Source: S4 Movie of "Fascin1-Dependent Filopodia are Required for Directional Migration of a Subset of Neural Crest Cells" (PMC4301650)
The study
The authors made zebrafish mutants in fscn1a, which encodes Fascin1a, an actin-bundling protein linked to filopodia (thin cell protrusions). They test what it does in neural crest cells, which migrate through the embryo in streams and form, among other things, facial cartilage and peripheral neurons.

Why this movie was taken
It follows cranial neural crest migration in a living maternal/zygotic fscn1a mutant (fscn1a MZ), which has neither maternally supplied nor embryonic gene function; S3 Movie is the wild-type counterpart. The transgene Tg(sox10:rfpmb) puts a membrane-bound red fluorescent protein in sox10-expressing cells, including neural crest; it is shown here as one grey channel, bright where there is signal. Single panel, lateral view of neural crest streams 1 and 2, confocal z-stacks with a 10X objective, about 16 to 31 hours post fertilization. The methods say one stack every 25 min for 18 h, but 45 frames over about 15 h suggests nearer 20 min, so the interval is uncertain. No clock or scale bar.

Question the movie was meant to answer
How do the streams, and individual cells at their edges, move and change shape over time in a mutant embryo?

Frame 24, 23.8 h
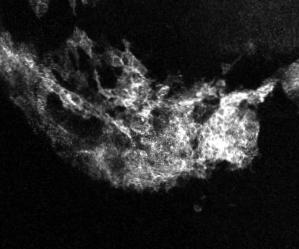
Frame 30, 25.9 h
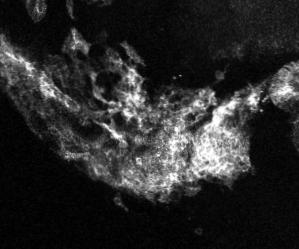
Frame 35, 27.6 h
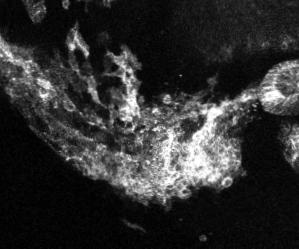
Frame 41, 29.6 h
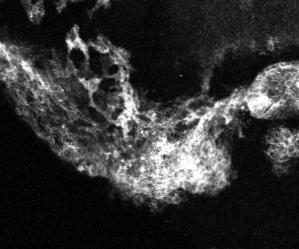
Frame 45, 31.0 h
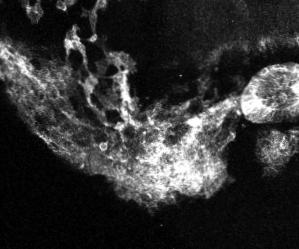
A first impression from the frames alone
The streams separate and then lose their boundary, with only a dorsal pocket left. Frames: the cleft is sharp and deep at 18.4-20.1 h, splits into two pockets by about 23.5 h, and its lower half fades from about 24.5 to 26.2 h. The upper pocket is then crossed by elongated cells and breaks into slits from about 28.6 h. According to the earlier comparison, the wild-type cleft stays dark to 31 h halfway down. Knowledge: sharp streams depend on repulsive cues and contact behaviour, which cells could read through thin protrusions. Inference: crest without Fascin1a may set up a boundary but fail to maintain it. Overlap at different depths, staging or individual variation could look the same.

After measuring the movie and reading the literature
Gap between neural crest streams closes, probably normally
In one fascin mutant fish embryo the dark gap between the first two streams of facial precursor cells disappears by about 26-27 hours; the two wild-type movies also show the streams joined at their lower end, as published anatomy describes, so only the earlier timing in this single mutant is left unexplained.

The tests that would decide the cause could not be run: there are no optical sections, no label separating the two streams, and only one 10X movie per genotype. I also did not test how far the result shifts if the hand-placed cleft endpoints move.

What is seen: between 20 and 31 h the dark cleft between jaw-arch crest (stream 1) and hyoid crest (stream 2) vanishes in this one mutant. Brightness along it, relative to the flanks, rises from 0.28 at 20.8 h to 0.80 at 29.6 h and reaches ordinary tissue values at about 26-27 h; dark length falls from 35 pixels to none. Focus, saturation and splicing do not explain it. A dorsal pocket remains, crossed by strands. The ventral end was already partly filled at 20.8 h, so full separation followed by loss was not seen.

The wild-type 10X movie also closes from below, later: by 31 h its lower third has no gap (1.05), its middle is at 0.64 and only the top stays dark (0.12). In the wild-type 60X movie at 26 hpf, cells and protrusions bridge below an open slit in 6 of 6 sampled frames, with lengths overlapping the mutant's. So ventral joining appears in 2 of 2 wild-type movies, if the 60X slit is the same cleft, which I infer. Wild-type dlx2a domains touch on both sides at 28 hpf. Published wild-type anatomy agrees: arches 1 and 2 are separated by the first pouch and connected through ventral mesenchyme (PMC3691169). The lasting pocket is probably that pouch (inferred).

Several measurements go against a wholly normal reading. This mutant closes roughly 4-5 h before this wild type. Mean convergence is higher in the mutant at f15-23 (0.62 versus 0.00 pixels per frame, errors overlapping), though equal at f23-35. Over its hour the wild-type 60X bridge dims from 0.54 to 0.36 of tissue brightness, while the mutant bridge lengthens. Fig. 3A keeps a clear wild-type notch at 26 hpf on both sides, less clear in the mutant.

These leave earlier timing in 1 of 1 mutant versus 1 of 1 wild type. Staging, tilt, depth and individual variation are equally untested, but the two wild types already differ at 26 h. The authors report no obvious leading-edge differences in 20 embryos, no hyoid defects and normal pouch endoderm. I give a Fascin1a-specific effect on this boundary about 9%; mixing of streams and loss of repulsion remain untested.

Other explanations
These are not mutually exclusive with one another, so the numbers do not sum to 1.
1) Staging, tilt, depth or individual variation explains the mutant's earlier timing (0.65). For: single embryos, uncertain frame interval, and two wild types differing at 26 h (S1 bridged, S3 open). Against: no stage landmark or z-plane was measured to prove it.
2) Projection overlap without true contact in S4 (0.25). For: 10X/0.45 stacks. Against: 60X S1 and S2 show bridging, though also as displayed images with no z information.
3) Fascin1a-dependent failure to keep streams apart (0.1). For: earlier closure in 1 of 1 mutant vs 1 of 1 wild type; clearer wild-type notch in Fig. 3A; S1/S2 bridge trends in opposite directions. Against: wild types also join ventrally; authors saw no obvious leading-edge behaviour differences (n=20) and no hyoid defects. Cause, mixing and repulsion are untested.
4) First-pouch endoderm defect (0.05). Against: nkx2.3 pouches called normal at 30 hpf (S8).
5) Focus, splice, bleaching or display artefact (<0.05): checks found none.

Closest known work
PMC3691169 (opened), nearest. Same: 24-32 hpf lateral confocal projections and time-lapse; arches shorten front-to-back; arch 2 moves anteriorly; arches separated by the first pouch and connected through ventral mesenchyme, in wild type. Differs: fli1a:EGFP, edn1/hand2 mutants, no fscn1a. Left as new: only the earlier and fuller closure in one fscn1a MZ embryo, untested as a genotype effect. PMC479042 (opened): pouches separate arches; integrin alpha5 mutants lose the first pouch and disorganise nearby hyoid crest. PMC4301650 (source, opened): misplaced first-stream cells, not cleft loss. PMC12862124 and PMC6497294 (only search openings read): models of stream confinement. No hit in the searches reported Fascin and stream 1/2 mixing.

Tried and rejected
Focus jump or splice at f29-31: none. Faster convergence of stream 2 on stream 1, mutant vs wild type in px/frame: f15-23 0.62 vs 0.00, f23-29 0.17 vs 0.17, f29-35 0.67 vs 0.67, f35-45 0.20 vs 0.30; errors about 0.2-0.5, so neither a difference nor equality is established, and the early window goes against equality. Hidden residual cleft after f35: nothing beyond the null. Cell crossing: not testable with one label at this resolution. Figs 6A/8B rejected as controls because slit identity is uncertain.

